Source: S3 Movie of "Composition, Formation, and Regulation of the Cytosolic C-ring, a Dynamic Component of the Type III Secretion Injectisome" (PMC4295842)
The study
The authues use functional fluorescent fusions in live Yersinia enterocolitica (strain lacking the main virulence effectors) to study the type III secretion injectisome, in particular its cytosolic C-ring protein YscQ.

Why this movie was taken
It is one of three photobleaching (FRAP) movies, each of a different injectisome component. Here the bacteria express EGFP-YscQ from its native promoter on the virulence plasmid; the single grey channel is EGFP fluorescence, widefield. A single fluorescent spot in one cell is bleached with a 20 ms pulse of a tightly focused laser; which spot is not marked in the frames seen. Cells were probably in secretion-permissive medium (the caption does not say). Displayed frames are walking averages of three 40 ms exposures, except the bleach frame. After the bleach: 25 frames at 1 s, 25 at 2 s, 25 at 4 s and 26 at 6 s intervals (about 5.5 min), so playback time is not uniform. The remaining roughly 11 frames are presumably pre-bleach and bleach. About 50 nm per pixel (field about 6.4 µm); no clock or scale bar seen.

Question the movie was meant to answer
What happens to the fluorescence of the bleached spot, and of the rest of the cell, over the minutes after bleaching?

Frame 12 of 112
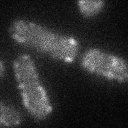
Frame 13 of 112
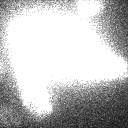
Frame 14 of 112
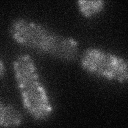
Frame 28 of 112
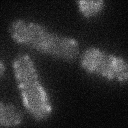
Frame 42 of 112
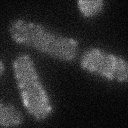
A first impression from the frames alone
Cytosolic YscQ evens out over tens of seconds, far slower than free diffusion would predict. Seen: the bleached end is clearly darker than the far end in frames 14-26 and only nearly matches it by about frame 42, roughly half a minute later. Established: soluble bacterial proteins, even in sizeable complexes, cross a cell of this length within seconds. Inference: much of the apparently diffuse signal may be transiently bound (dim injectisomes above and below focus, membrane, or large assemblies), or passage along the cell may be hindered by a constriction or the nucleoids. Reversible dark-state EGFP may contribute, but should relax similarly at a given dose whether or not molecules move.

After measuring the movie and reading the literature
Diffuse YscQ signal mixes surprisingly slowly after bleaching
In the one bleached Yersinia cell shown, the seemingly diffuse glow of a secretion-machine protein took about a minute to even out along the cell, slower than published molecular speeds predict, perhaps because much of that glow is temporarily bound protein, though this cause was not tested.

The deciding controls (the same pulse on free EGFP, on EGFP-YscQ without its membrane ring, and on fixed cells) do not exist here, so the slow mixing is seen and its cause is inferred. Everything rests on one directly bleached YscQ cell (1 of 1), plus one grazed neighbour with a weaker gradient that also fades. The other two movies show other proteins.

YscQ forms the cytosolic ring of the Yersinia injectisome and swaps between injectisomes and a cytosolic pool. Here one focus at one pole was bleached, but the pulse dimmed that whole end. Two to four seconds later the core signal, foci excluded, slopes from about 0.9 of its earlier value at the far end to 0.53 at the bleached end. The imbalance decays over roughly 40-76 s depending on the measure and is unfinished at frame 42, so it is slower than the reader said. Drift is below half a pixel. The same measure does not relax for YscC, but partly does for YscV.

Published YscQ complexes move at 1-5 um2/s, which would level such a cell in a second or two. If three quarters of the signal were that mobile, the far end would have dimmed at once. The bound on fast mixing is 0.29 (0.17-0.40) relative to distant cells or 0.44 (0.35-0.53) without that correction. That excludes a 76% mobile share, but barely conflicts with the source paper's 'more than 50%'.

In the first 17 s the bleached half brightens while the far half does not fade, which suggests EGFP returning from a dark state. From 17 to 82 s the far half loses 0.028-0.038 of the cell's signal while the bleached half gains 0.038-0.055, whichever reference is used; over the whole 3-82 s the far-half loss is small and reference-dependent. So transfer is real but may explain less than half of the recovery.

The simplest account is that much of the haze is YscQ on unresolved injectisomes, released at about the pace of the bleached focus (52 s here). Persisting slopes inside each half argue against a septum. Slow diffusion near 0.03 um2/s fits equally well but contradicts FCS and tracking.

The source paper shows this cell, dim end visible (Fig 3C), but analyses only the spot. Nearest opened papers: PMC4295842, PMC5490264 and PMC9769973. What is new is a gradient and a mixing bound in one cell. The reader's bound-pool idea is plausible, not proven, and photophysics contributes more than the reader allowed.

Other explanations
1. Reversible EGFP dark state as main cause. For: in the first 17 s the bleached half gains 0.043-0.060 with no far-half loss, about half or more of its gain by 82 s; photoswitching is a recognised FRAP artefact. Against: it does not make the far half fall after 17 s, and it does not explain why free molecules had not already mixed at 2-4 s. Contributor likely (0.65); main cause 0.18.

2. Very slow bulk diffusion or large assemblies, effective D about 0.03 um2/s (fit 0.034 +/- 0.002). For: fits equally well; middle bins seem to level before the ends. Against: FCS gives EGFP-YscQ 2.41 um2/s and tracking 1.3 and about 5 um2/s. 0.15.

3. Constriction or septum. Against: smooth ramp, and slopes persist inside each half (left -0.037 per bin at 3 s, -0.027 at 23 s, -0.017 at 38 s; right -0.028, -0.020, -0.005), where fast pools would be flat. As sole cause 0.07.

4. Drift, focus, display or codec artefact. Drift small, gradient starts at the bleach, unbleached parts do not share it. Whole-field brightness changes after about 100 s limit late amplitudes. 0.03.

5. Unusually crowded or damaged cell, or laser damage: not excluded with one cell. 0.07.

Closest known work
Nearest: PMC4295842 (opened), same movie: spot exchange t1/2 68 s, PALM >50% mobile above 0.15 um2/s. Same: exchange time scale. Left as new: the whole-cell gradient, its 40-76 s decay, and the bound on fast mixing, in one cell.
PMC5490264 (opened, passages): FCS of EGFP-YscQ 2.41 um2/s; strong initial photobleaching in wild type, read as injectisome-bound protein and absent without YscD. Same: a bound part hides in the signal. Differs: no cell-scale FRAP in the passages read.
PMC9769973 (opened, passages): SctQ at 1.3 and about 5 um2/s, 24% below 0.5; 10% slow and non-membrane without SctD. Differs: predicts fast mixing.
PMC10769875 (opened, passages): SctQ complexes about 1-2.3 um2/s, by tracking.
PMC4169462 (opened, passages): photoswitching artefacts in FRAP.
PMC3182251 (abstract only): GFP 3-14 um2/s in E. coli. PMC4161238 (abstract only): FliN turnover in the flagellar motor.

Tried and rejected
Diffusion versus exchange fits of the 12-bin profile: indistinguishable. Two-component fit: rms 0.0070 vs 0.0077 with the fast tau stuck at its 8 s limit; it hints at an early faster part but is not reliable. Persistent fine texture in the core (r 0.6-0.8): fits fixed structures but confounded by cell shape. Spot excess over a nearby patch went negative because the patch was bleached less. Bleach footprints from S1/S2 are broad (S2: 0.16 at centre, 0.70 at 1 um), but come from mCherry strains, so not used quantitatively. An apparently balanced transfer (sum constant 17-82 s) did not hold with the right cell as reference (sum 0.788 to 0.815), so I no longer claim strict balance. Searches 19, 20, 25, 26, 32 and 36 showed no cell-scale FRAP mixing time for SctQ.

